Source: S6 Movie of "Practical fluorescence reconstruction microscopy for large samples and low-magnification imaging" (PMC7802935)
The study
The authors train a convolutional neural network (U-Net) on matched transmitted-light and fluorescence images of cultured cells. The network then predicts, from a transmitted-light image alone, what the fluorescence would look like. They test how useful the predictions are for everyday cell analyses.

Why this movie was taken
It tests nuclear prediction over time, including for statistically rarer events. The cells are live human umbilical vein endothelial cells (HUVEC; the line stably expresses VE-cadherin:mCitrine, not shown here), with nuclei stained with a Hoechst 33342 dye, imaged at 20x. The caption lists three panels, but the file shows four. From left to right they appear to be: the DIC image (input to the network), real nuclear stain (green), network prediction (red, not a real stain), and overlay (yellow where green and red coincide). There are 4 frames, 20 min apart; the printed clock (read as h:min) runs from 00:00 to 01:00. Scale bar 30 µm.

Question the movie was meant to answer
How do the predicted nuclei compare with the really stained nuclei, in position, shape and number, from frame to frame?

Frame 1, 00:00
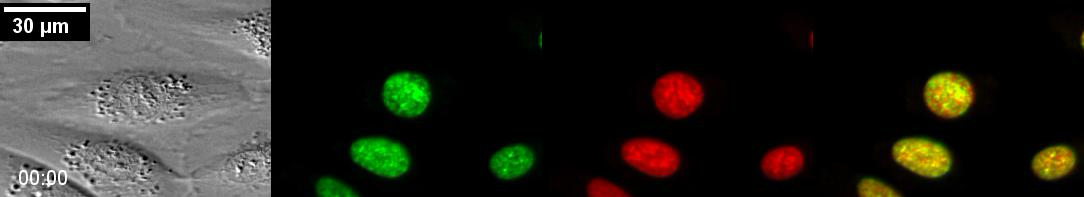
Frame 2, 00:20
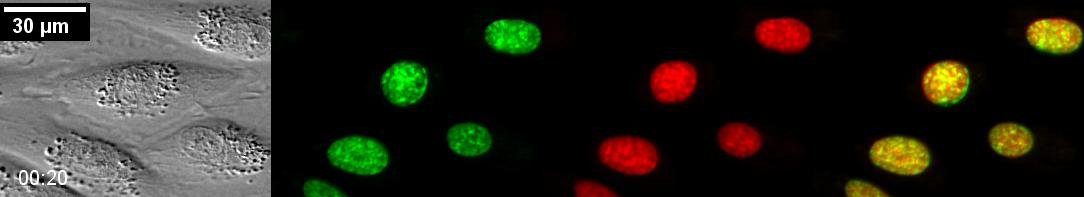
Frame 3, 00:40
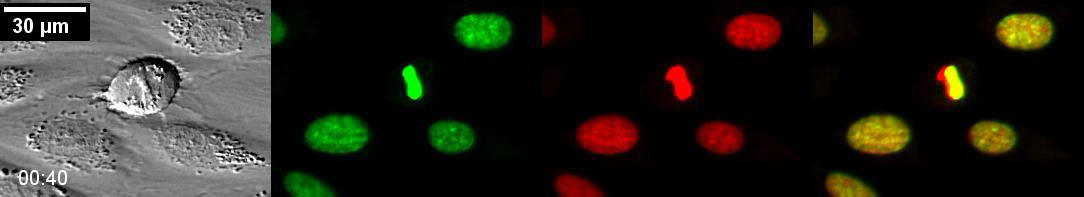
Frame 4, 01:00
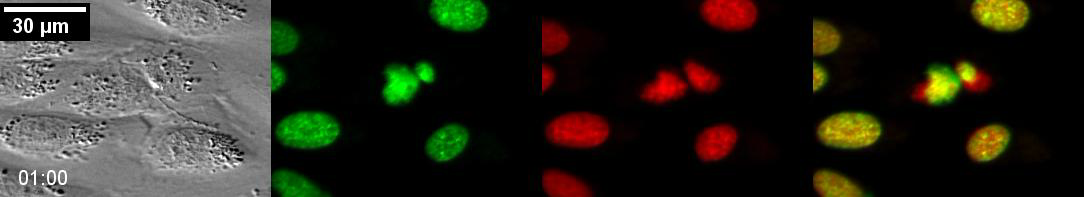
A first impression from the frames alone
The network appears to restore a normal division, so stain-prediction disagreement could flag abnormal segregation. The prediction draws two separated, more equal daughters about 14 µm apart where the stain shows touching, unequal masses about 10 µm apart. The two predicted masses are displaced outward in opposite directions, which a simple channel shift cannot produce. A plausible reading is that the network places nuclei from territory layout and learned examples. The error is then informative: cytoplasmic organisation says normal division while DNA does not. It also means dye-free prediction could hide aneuploidy.

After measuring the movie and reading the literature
Predicted daughter nuclei too even and far apart
Just after one cell divides, a network that guesses nuclei from an unstained image draws two fairly even, well-spaced daughter nuclei where the real dye shows a large and a small mass in contact, but a similar error appears in the one normal-looking division measured, so it cannot be read as a sign of faulty chromosome sharing.

What is not tested comes first. No clean normal HUVEC division was found as control, what the network uses cannot be probed, and there are no z-stacks or raw intensities. The cause is inferred.

What is seen is one event. The central cell is in metaphase at 40 min and has divided at 60 min. The dye then shows a large and a small mass in contact, about 10 µm apart, with a 3.7-fold intensity difference. The prediction shows two masses about 13.5 µm apart with a 1.5-fold difference. Horizontally the two are pushed in opposite directions, though both also shift down; neighbours align. In the parent movie S4 the event ranks first of 389 isolated objects for over-spreading in its frame. The predicted pair is not equal, and it fuses at low thresholds.

Does the network restore a normal division? The left predicted mass stops near the DIC ridge but the right one overlaps it, so filling of daughter territories is plausible, not shown. Lag is unlikely from 288 nucleus observations, without a positive control.

Does mismatch flag abnormal segregation? S6 is a crop of S4. Of six bridged, lobed or unseparated HUVEC events in that field, chosen by mismatch, three are drawn too far apart, one is split without outward shift, and two are under-drawn. In event A the prediction has two bodies 29 µm apart over one bridged stained body; at the next frame both show one nucleus, if position identifies the cell. That is one of one followed clearly, so persistent hiding is not shown. One C-shaped nucleus is later drawn as lobed, at (235,136), but another, at (226,288), is filled in. Against specificity, the one normal-looking division measured, in MDCK, is also over-separated, about 7 against 4-4.5 px. It is another cell line and network, judged normal from a single frame. Rounded and dying cells mismatch as well, and only 11 of 48 lowest-overlap objects are bright.

Aneuploidy is not supported: the image is scaled, partly saturated and single-plane. Two rounded cells followed for 20 min, (226,288) and (232,84), each then show one nucleus; dye or light damage could contribute, but that is inference.

The source presents the movie as a success in a sentence and a caption; Figs 4 and 5 and S1 Table show no mitotic error, while S8 and S3 Figs were not opened. The nearest paper opened, PMC10878516, already reports weak label-free performance at mitosis. I commit to an ordinary stage-specific reconstruction error, 70%.

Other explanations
1. Mismatch specific to missegregation (about 8%). For: 3 of 6 bridged or unseparated HUVEC events are over-separated. Against: 1 of 1 normal-looking division also is; 3 of 6 are not; rounded or dying cells mismatch too. The needed normal HUVEC control is missing.
2. Exposure delay between DIC and stain during separation (about 8%). Against: offset against velocity for 288 S4 nucleus observations gives lags of -0.07 and -0.16 min, intervals within -0.42 to +0.16. Limits: pixels of 3 µm, offsets over 1.5 px were excluded, no positive control, MDCK not tested; a network trained on lagged pairs could absorb some lag. That a 3.3 µm gap needs over a minute is inference.
3. Focus or height: a daughter out of the stain's focal plane looks small (about 10%). Not excluded.
4. Threshold or display effect as the whole cause (about 4%): the distance difference survives usable thresholds and a fit, but "separated" depends on threshold.
5. Channel shift: excluded as sole cause because neighbours align and the horizontal displacements oppose.
6. Learned bias to equal daughters: possible part of the best explanation; the predicted pair keeps a 1.5-1.7 ratio.

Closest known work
Nearest: PMC10878516 (opened): U-Nets on phase-contrast iPSC colonies trained from fluorescence; mitosis detection F1 0.70 against the fluorescence reference, 182 of 629 manually annotated mitoses missed, and two daughters are imposed at the mother's axis ends when only one is found. Same: label-free networks err at mitosis. Differs: event detection, not predicted DNA position or share. Left as new: one measured example, plus one more in the same field, of two daughters drawn too far apart and, in the target, too equal.
PMC7802935 (source, opened): same movie, presented as success, mismatch not mentioned in the parts read.
PMC12705451 (opened): detecting hallucinations in virtual tissue stains; not mitosis.
PMC12265572 (opened): pixel-wise MSE training smooths predicted nuclei; no mitosis passage found.
PMC7431134 (opened): label-free imaging of a dividing cell; no failure analysis in the passages read.
PMC10509460 (opened): SiR-Hoechst with light causes anaphase bridges; cites Hoechst phototoxicity.

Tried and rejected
Channel shift. Acquisition lag (with the limits given). Threshold dependence. S4 as independent evidence: S6 frames 1-4 match one position in S4 at 0.95-0.97, so the target is the same cell. S3 and S5 share its DIC (r > 0.999). Brightness-and-spacing search for clean HUVEC anaphase pairs gave only pairs I could not establish as sisters. Automatic split test in S4 at threshold 80: only 2 of 1,635 stained objects over four frames overlap two predicted ones, (181,181) and (106,223); neither the target nor A is flagged, so this test misses the effect. Rounded or dying cells (188,107), (12,156), (294,92), (118,265) were not counted as divisions. My earlier statement that the lowest-overlap objects are mainly bright was wrong and is withdrawn: 11 of 48.

